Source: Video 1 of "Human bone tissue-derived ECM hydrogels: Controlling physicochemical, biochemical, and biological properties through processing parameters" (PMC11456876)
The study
The authors make hydrogels from demineralized, decellularized human trabecular bone powder digested with pepsin. They vary powder size and digestion time, and test the gels' properties and how human bone marrow stromal cells (HBMSCs) respond to them.

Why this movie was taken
It is part of the cell behaviour tests. A droplet of gel was set in the centre of a tissue culture plastic well, and HBMSCs were seeded at 10,000 cells per well. The cells carry no stated label; this is a greyscale transmitted-light view in a single panel. The field shows a smooth area on the left and a textured area on the right; the textured side is probably the gel and the smooth side the plastic, but nothing in the frames labels them. The three videos probably show 7-day digests of three powder sizes (45–250, 250–1000, 1000–2000 µm); which one this is, is not stated. The methods give one image every 6 min for 24 h, at 37 °C and 5% CO2. No clock or scale bar is printed.

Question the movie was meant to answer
How do the cells' shape and position change over time on the plastic, on the gel and near the boundary between them?

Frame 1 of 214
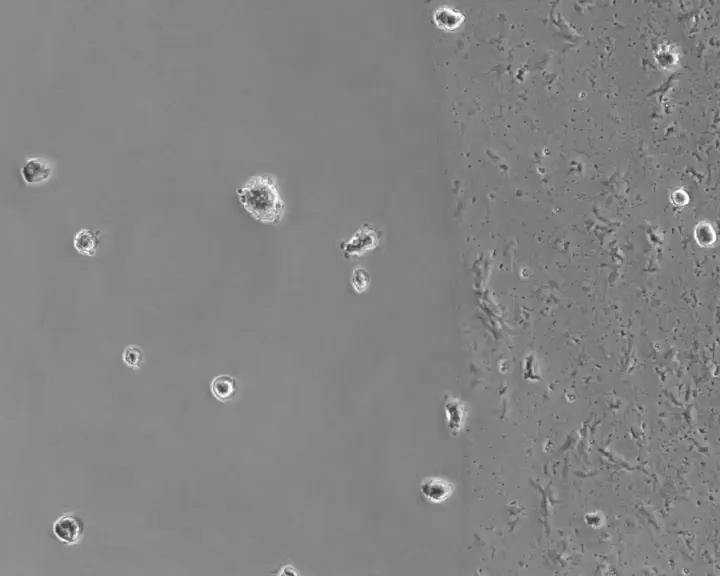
Human bone marrow stromal cells are adherent, mesenchymal cells, and here they are in the first stage of settling, mostly still compact and not yet polarised for crawling. They face two substrates: bare culture plastic, probably the smooth side, where cells usually hold on through serum or self-secreted proteins, and a bone matrix gel, probably the textured side, whose pepsin-solubilised collagen should offer integrin ligands on a softer, fibrous support. The strands and specks within it may be collagen aggregates or incompletely digested bone powder.

In stromal cells generally, integrin binding triggers actin-driven protrusion, focal adhesions form, and myosin contraction then elongates the cell and pulls it along. The experiment asks whether that sequence differs on plastic, on gel and at the border, where cells might cross, align or stay put.

Most cells are small and rounded with bright rims, as thick, weakly attached cells appear in transmitted light. Several have ragged margins, which could be early protrusions or blebs, and a thin skirt surrounds one round cell on the plastic, perhaps its first lamella. The largest granular body could be one spreading cell or a clump. A few cells sit at the border, and others are already on the gel, equally unspread.

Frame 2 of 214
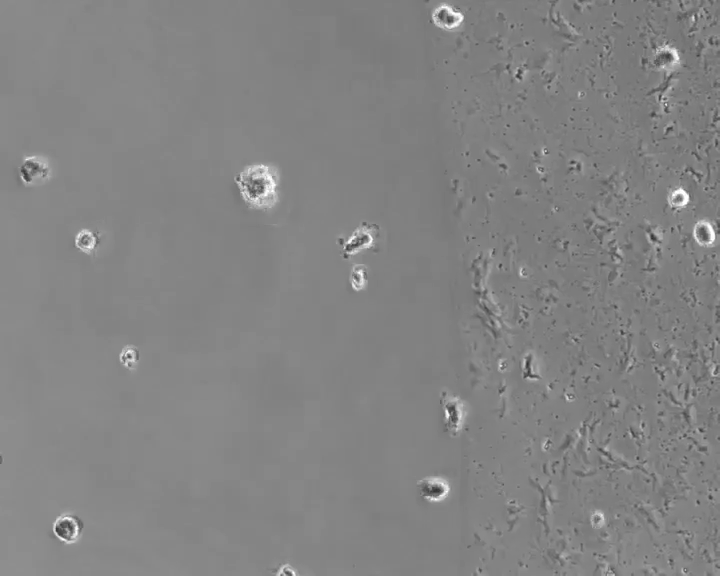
The cells are still testing their hold on the substrate, and attachment on the plastic is not yet secure. The round cell with the thin skirt has gone, with no cell body or spread remnant nearby. It was probably a loosely held cell carried off by medium movement, since crawling out of view within one nominal 6-minute interval would be implausibly fast. My earlier reading of its skirt as a first lamella is therefore doubtful; it may have been an optical halo.

The large granular body has become rounder and shifted away from its former lower edge, while a paler, thinner apron shows along its right and lower sides. Actomyosin contraction with renewed protrusion could do this, but so could a weakly anchored clump rolling or settling.

On the gel, the uppermost cell has lost much of its ragged margin and the lowest looks rounder and brighter, consistent with surface projections or blebs being withdrawn. No cell has clearly spread, elongated or crossed the border.

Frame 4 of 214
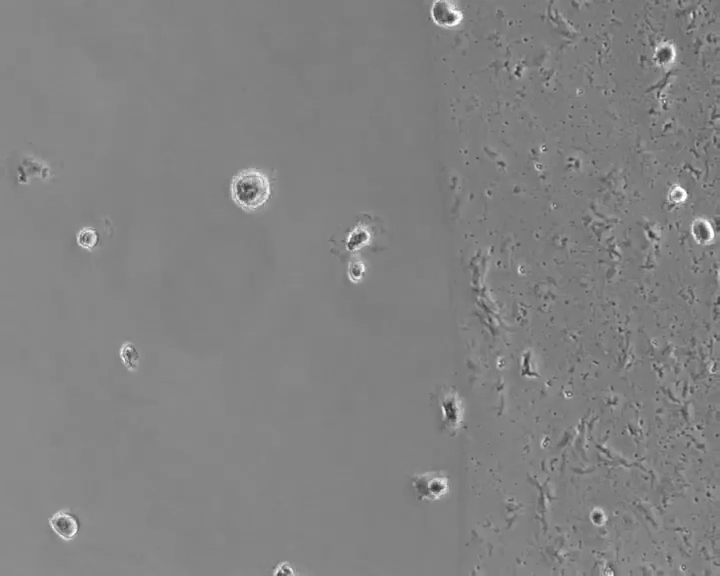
Some cells on the plastic have begun to spread, while those on the gel stay compact. The upper member of the close pair now has a smaller bright body inside a thin, ragged apron, and the lower cell beside the border has put out a flat sheet away from the gel. Actin polymerisation is probably driving these margins outward as integrin contacts begin to hold. The upper cell at the far left has lost its bright rim over two steps, leaving a dim granular patch: it has probably flattened, although collapse of a dying cell could look similar.

The large granular body has become round, with a darker granular centre and an even rim. This favours one cell over a clump, but its outline has not enlarged, so cortical rounding fits better than spreading.

On the gel, the uppermost cell has retracted its remaining ragged margin. Slower engagement with the softer matrix is possible, but this is too early to call a substrate effect.

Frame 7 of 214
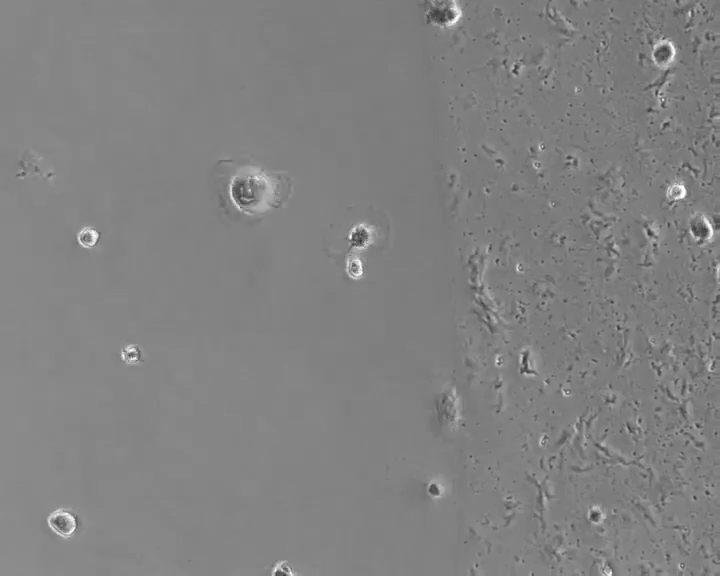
Spreading has accelerated, and the large round cell on the plastic now makes its first clear lamella. Its rim bulged slightly at first, then thin sheets emerged on several sides and widened within two nominal 6-minute intervals, with a broad fan facing the cell pair. Such fast, many-sided extension fits Arp2/3-driven actin assembly before the cell chooses a front. Its body stays thick and granular, so the periphery is leading; this also strengthens the single-cell reading.

The upper cell of the pair has extended its apron into a very thin disc around a compact body, while its neighbour stays rounded. The upper border cell has lost its dark, thick body and probably flattened. The lower one's sheet abruptly disappeared from view, by either retraction or extreme thinning. The far-left patch keeps fading without re-rounding, so flattening or death remains possible.

On the gel side, the topmost border cell and one right-hand cell have lost part of their bright rims, possibly starting to flatten. This weakens any idea that gel cells simply remain inert.

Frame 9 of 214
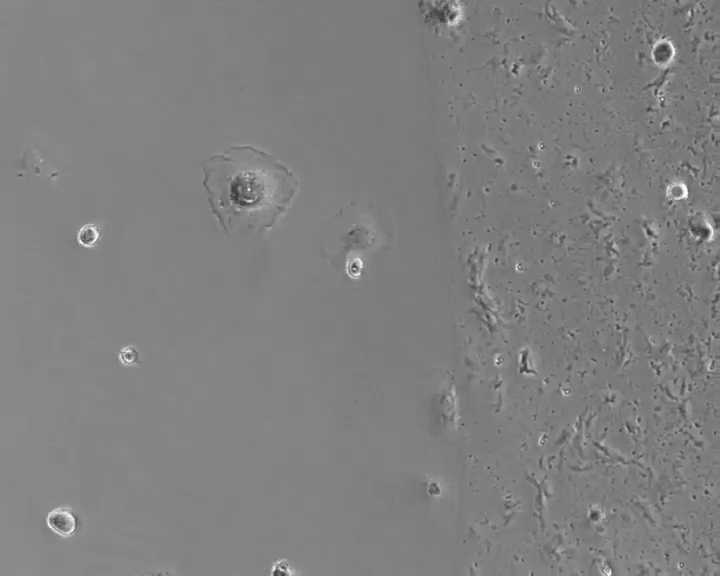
Spreading on the plastic now moves from edge extension to flattening of the cell body. The large cell first joined its separate sheets into a nearly complete skirt; then, in the second interval, its outline advanced only modestly while the body lost its bright rim and became lower. Cytoplasm is probably redistributing into the lamella as adhesions hold it. The margin also became crisp and scalloped, suggesting ruffling or local retraction. In spreading fibroblasts, edge advance slows as membrane tension and myosin contraction rise, which could explain this. No single front has emerged.

The upper cell of the pair keeps its thin disc, while its thick body flattens abruptly in the second interval, so edge again precedes body. Its partner and the scattered small cells stay rounded, so attachment is unsynchronised on one surface.

At the border, the topmost cell looks flatter on its plastic-facing side, and the lower one is dimmer. On the gel, one right-hand cell keeps losing its rim, probably flattening, while the uppermost stays round. No cell has crossed.

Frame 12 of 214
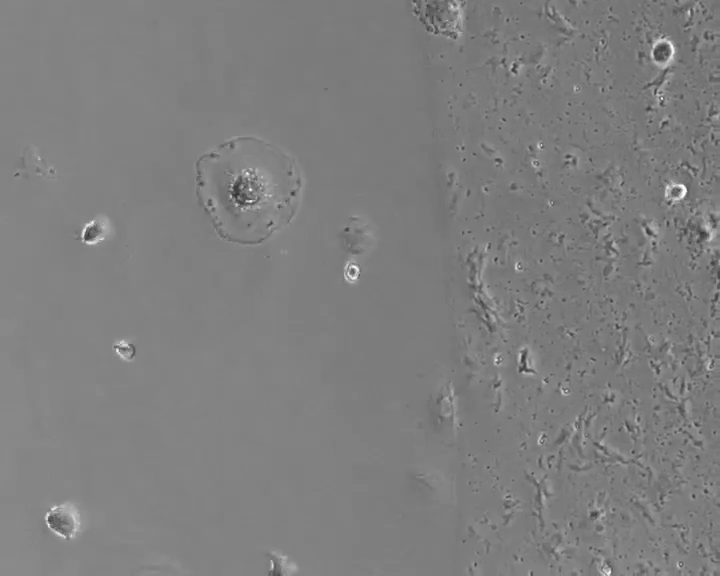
Spreading has become more widespread, and the large cell on the plastic is consolidating rather than choosing a direction. Its scalloped margin has filled in to a smooth, nearly circular edge, mostly within the first two intervals. That favours ruffling over lasting retraction. Dark spots just inside the edge could be folded ruffles or macropinosomes, the fluid-filled vesicles that ruffles can form. Granules now fan out from the body, probably organelles moving into the lamella along microtubules.

The smaller cells on the plastic are now joining in: the left one leans with a paler flank, probably an early one-sided protrusion, and the lower-left one loses its bright rim. The upper cell of the pair has lost its visible disc edge, through thinning or retraction, while its partner stays round.

At the border, the topmost cell widens into a granular, lobed sheet, and the lower one's dark body gives way abruptly to a faint patch, probably flattening. On the gel, the right-hand cell's thick body merges into the matrix texture, consistent with spreading, but the uppermost remains round. No cell has clearly crossed.

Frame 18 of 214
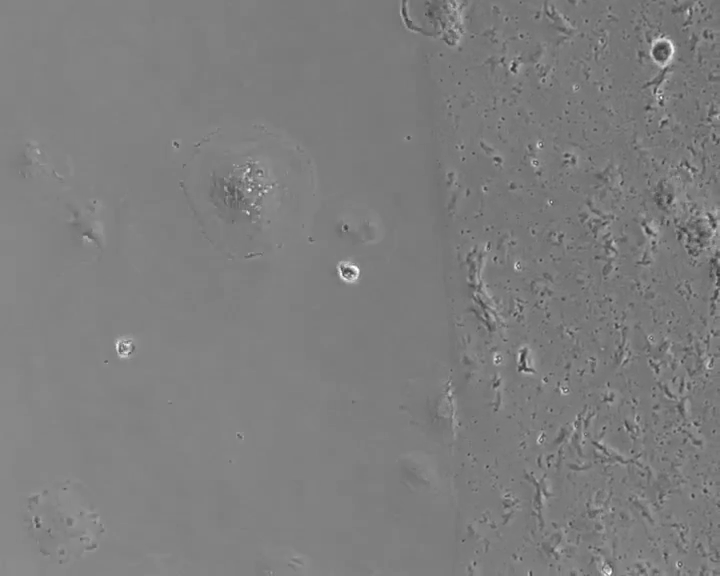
Cells on both surfaces now flatten, so the gel is not blocking spreading. On the plastic, the large cell keeps enlarging slowly and evenly while its margin thins to a broken outline and its granules disperse. The dark spots inside its edge also fade, suggesting that ruffling is subsiding as the lamella settles. It still has no front.

The lower-left cell follows the same course faster: its bright rim goes within two nominal 6-minute intervals, and its body then sinks into a broad disc with spots around its periphery. The left cell flattens into an irregular, ragged form, so not every cell spreads evenly.

On the gel, a second right-hand cell stays compact, then abruptly loses its rim in one interval and flattens over the next three. Its collapse looks about as quick as on plastic, which weakens the slower-engagement idea, though matrix texture hides its final extent. The uppermost gel cell and two plastic cells remain round, so timing varies within each surface.

The topmost border cell pushes a smooth, curved lamella onto the plastic in the last interval, its first clear sign of favouring one side.

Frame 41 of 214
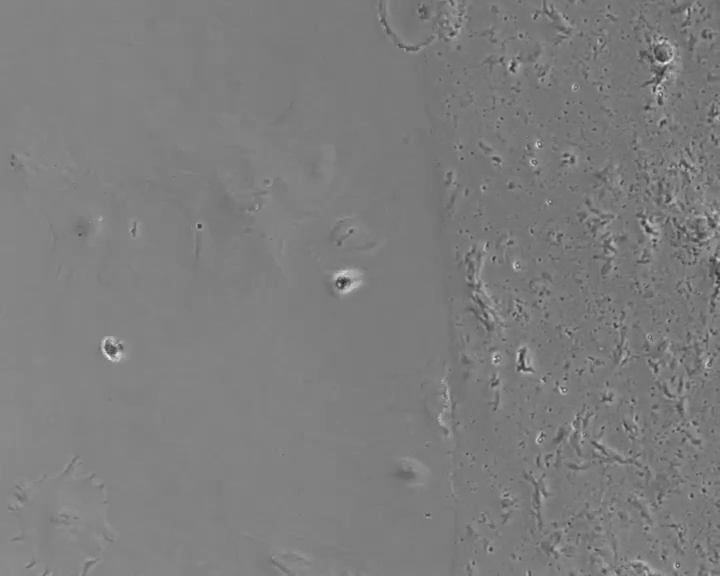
Spreading is giving way to very thin, tension-bearing adhesion. The large cell on the plastic first pushes a crisp, ruffled edge toward its upper-right side, a brief bias, then loses a traceable margin. Its granular body sinks more gradually, leaving faint radiating streaks, perhaps membrane folds or actin bundles. It has probably thinned beyond easy detection. A particle approaches the granular body, slides past it and stalls on the far side, so simple inward retrograde flow does not explain its whole path.

The lower-left cell turns its spotted disc into a scalloped edge with persistent radial spikes, while a transient central bulge flattens. Myosin tension pulling the margin inward between adhesions would explain the scallops. Two small plastic cells repeatedly change shape without spreading, so they are active but probably poorly anchored.

On the gel, the two right-hand cells widen into broad granular patches within the first hour of this interval, then grow fainter, so gel cells also spread and thin. The uppermost one lags: its bright rim fades slowly as ragged material thickens beneath it, suggesting delayed spreading along or pulling on matrix strands. The topmost border cell slowly widens its ruffled lamella over the plastic, while its granular part stays at the border, a plastic-facing bias without migration.

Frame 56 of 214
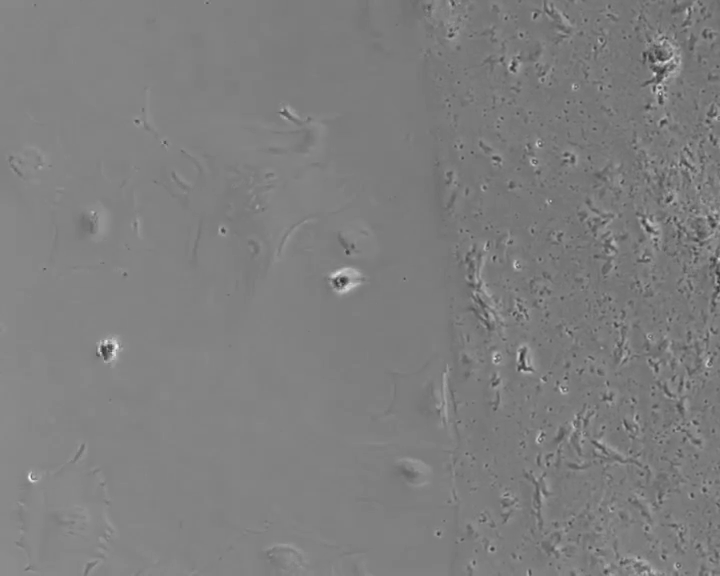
The spread cells on the plastic are moving from even spreading to local shaping, as tension and protrusion act on different edges. The large cell shows curved, persistent side margins, as contractile actin bundles between adhesions would produce. Its upper-left edge first throws up thick folds, then these subside as a narrow, beaded process reaches outward. The folds are probably ruffles and the process a new protrusion, though a retraction fibre could look similar. A ruffle at its upper-right also condenses into a pointed tip, but may belong to a neighbouring cell. The granular centre barely moves, so this is not yet migration.

The topmost border cell's lamella fades without its granular part advancing, so its plastic-facing bias looks temporary, by retraction or extreme thinning. Lower down, another border cell elongates along the gel edge while a thin, concave-edged sheet reaches onto the plastic.

The two small plastic cells keep changing shape without spreading. The uppermost gel cell grows more ragged, supporting delayed matrix engagement. No cell has clearly crossed.

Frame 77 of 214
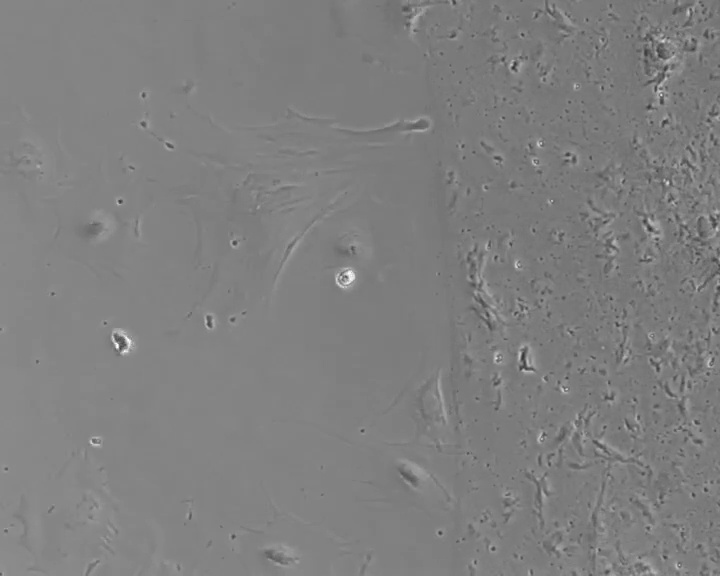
Polarity is now emerging on the plastic, and the large cell's axis points toward the gel. A thin sheet first spreads from its right side toward the border; late in the interval its upper edge condenses into a thick cord with a blunt tip at the gel margin. Its lower-right edge lengthens and straightens, while parallel streaks form beside the granular centre. These are probably actin bundles or membrane folds under myosin tension. The granules still barely advance, so front and sides are being shaped before the body moves.

The far side retreats. The upper-left beads stay in place as material around them withdraws, so my protrusion reading was probably wrong: retraction fibres or residue fit better. A small ruffle at the lower tip similarly shrinks to a stationary fragment.

The lower border cell becomes triangular, and a fine, straight process at its base reaches the gel margin; the cell below it narrows with a tail toward the gel. The pair's small cell rounds up fully; the other small cell keeps blebbing, possibly dying. On the gel, a slender strand appears where a compact cell had flattened, so it is more likely that cell's process than a matrix fibre. No cell body crosses.

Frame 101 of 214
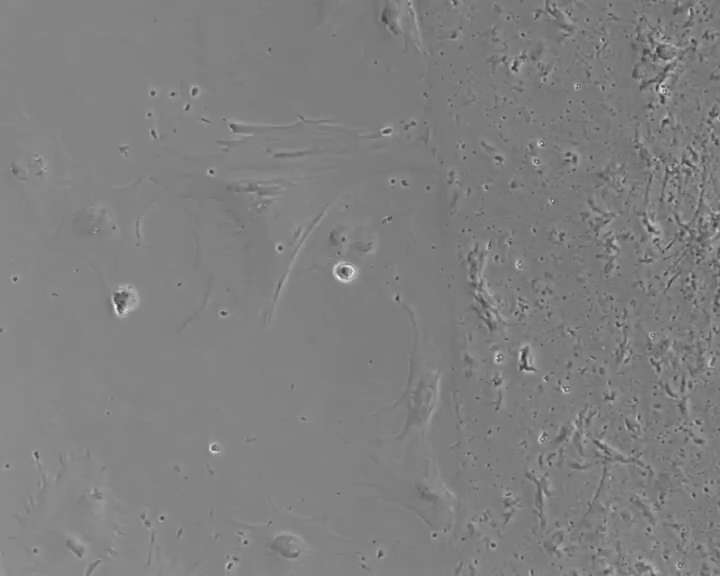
Contraction is now outrunning protrusion in the large cell on the plastic, so its turn toward the gel was not lasting. The blunt tip first held at the gel margin, then pulled back fairly quickly and stalled, leaving small fragments. Later the opposite edge also drew inward past its stationary beads. With both ends shortening around an almost immobile granular centre, actomyosin tension is probably reshaping the cell without carrying it forward. My earlier reading of this cord as emerging polarity toward the gel now looks premature.

The border cells act more decisively. The topmost one becomes smooth and shifts its granular body onto the plastic, so its plastic-facing bias was not merely temporary. The triangular cell elongates and sends a slender process parallel to the gel edge, while its lower neighbour flattens against that edge, suggesting guidance along the boundary. A fine process at the triangular cell's base crosses the margin by about half a rounded cell's width, then loses its plastic end soon after mid-interval, leaving a remnant on the gel. Cell material can therefore cross and stick there, although no body follows.

On the gel, straight strands appear just where the two right-hand cells had flattened, converging at the far right. They are probably those cells' tensed edges or processes, though matrix fibres pulled by the cells could look alike.

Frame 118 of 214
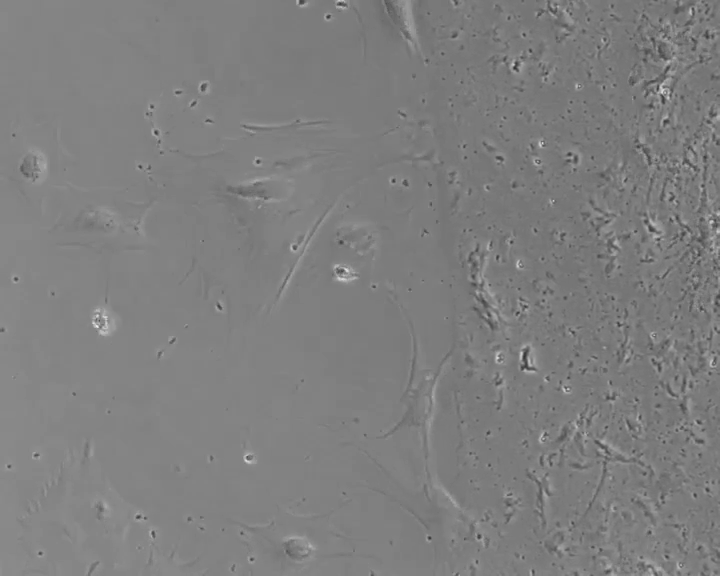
The border cells now pull their broad sheets into tension-bearing arms, with the gel edge as one anchoring line. The triangular cell sharpens its concave sides and becomes branched, extending one arm to the gel margin by mid-interval and another down to its lower neighbour. Myosin-driven contraction between a few strong adhesions would produce this. The neighbour thins into a tapered form whose tip passes the margin around mid-interval and lies about half a rounded cell's width onto the gel by the end. Its body stays on the plastic, so this is a protrusion taking hold across the border rather than migration.

The large plastic cell keeps shortening its upper cord, while its centre condenses into a distinct oval, probably a thickened perinuclear region. A thin process or retraction fibre reappears at the gel edge late on, so its contact there is recurrent rather than abandoned.

At the far left, a granular body with a surrounding skirt re-emerges, making my earlier death reading less likely. The blebbing cell drifts, later trailing a fine strand, while the pair's rounded cell becomes irregular; both still lack stable spreading. On the gel, the converging strands hold their pattern, consistent with sustained cell tension or fixed matrix structure.

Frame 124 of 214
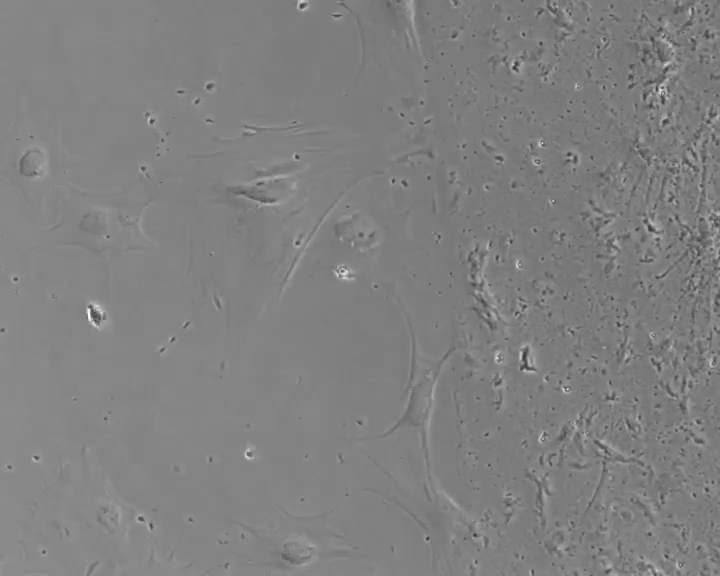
The large cell on the plastic is rearranging its cortex while its perinuclear region stays put. A raised fold forms above the central oval around mid-interval and persists, giving a wedge whose ridges meet on the side away from the gel; tension probably buckles the membrane or bundles actin there. A particle above the oval glides steadily gel-ward while neighbouring debris holds still, suggesting transport by cortical flow or, if engulfed, along microtubules. The gel-side cord bows gently as its upper end becomes clearer, consistent with contractile bundles redistributing load.

The blebbing cell smooths and stretches briefly, with a tail, then shortens into a dense, compact body. That polarisation did not lead to spreading; failed adhesion or dying shrinkage both fit. The lower-left cell's radial spikes fade, so some edge anchors have probably been released.

The branched border cell extends its plastic-side arm while the thin end of its opposite arm reaches just past the margin onto the gel. It is therefore probing both surfaces from a body that stays on the plastic. The strands on the gel are largely unchanged.

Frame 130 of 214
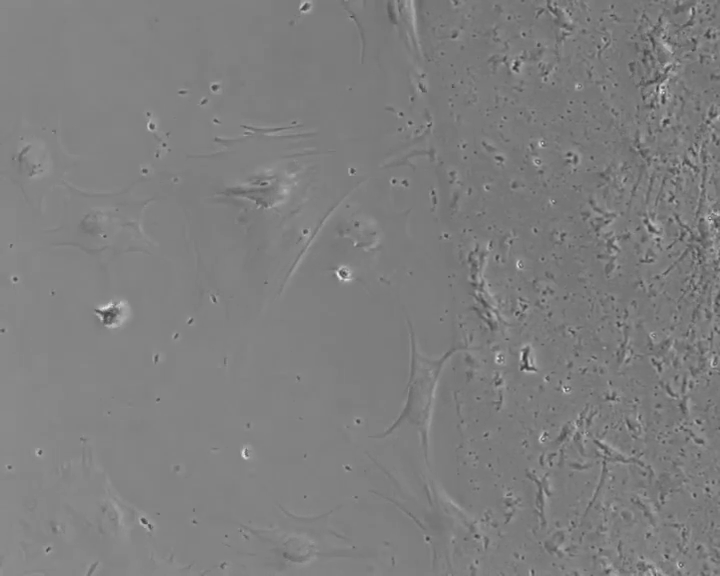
The long-compact cell on the plastic is active again. Its dense body first becomes rounder and shifts gel-ward, then a smooth, pale lobe swells from that side over two or three intervals, and finally short points form on the opposite side. Actin-driven spreading is possible, but so is a large pressure-driven bleb or swelling of a failing cell. Simple dying shrinkage now looks less likely.

The large cell keeps redistributing tension. Its gel-side cord draws back from its upper end and straightens, while parallel folds sharpen on the far upper side and the central wedge subsides into several ridges. The travelling particle continues gel-ward almost to the edge beside the cord. Outward travel argues against ordinary inward retrograde flow, so microtubule transport or another surface flow fits better.

The branched border cell partly withdraws its plastic-side arm and slightly shortens its upper arm, while its gel-side arm lengthens until most of a rounded cell's width lies over the gel. The plastic-side extension was therefore temporary probing, and the hold on the gel is growing. The strands on the gel barely change, and no cell body crosses.

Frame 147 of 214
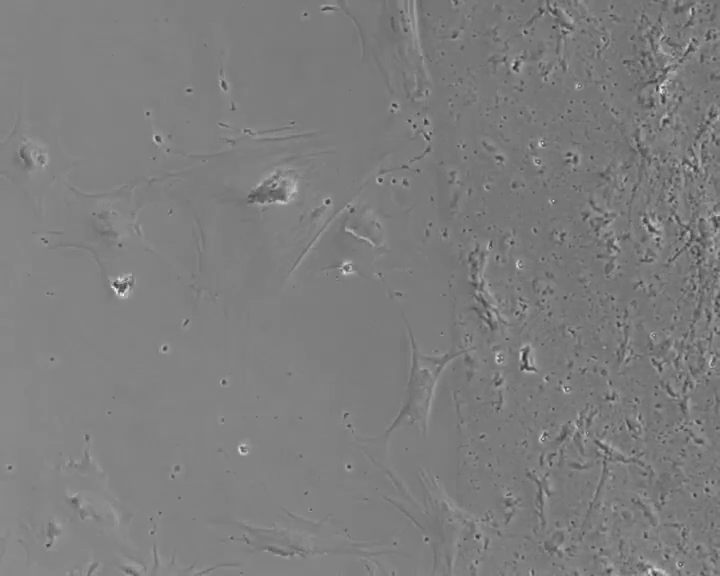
The large cell on the plastic is gathering its body inward while its periphery stays anchored. The streaked wedge away from the gel shortens, slowly at first, and by the end the perinuclear region is a thick, ragged mass with a bright rim. Myosin-driven cortical contraction would do this, although stress or early detachment is possible. Its cord persists, but the fine process at the gel margin breaks into beads, as a retraction fibre would when tension withdraws the cytoplasm.

The blebbing cell loses its pale lobe within three intervals, then alternates between stretched and compact forms. This favours a transient bleb over spreading. In the pair, one member raises a sharp fold across its thin sheet, probably a ruffle, while the other puts out fine side processes.

The bottom plastic cell stretches into a spindle, and the topmost border cell extends along the gel edge without a clear crossing. On the gel, several converging strands fade, so fixed matrix structure looks less likely than relaxed traction or withdrawn cell processes, unless focus shifted.

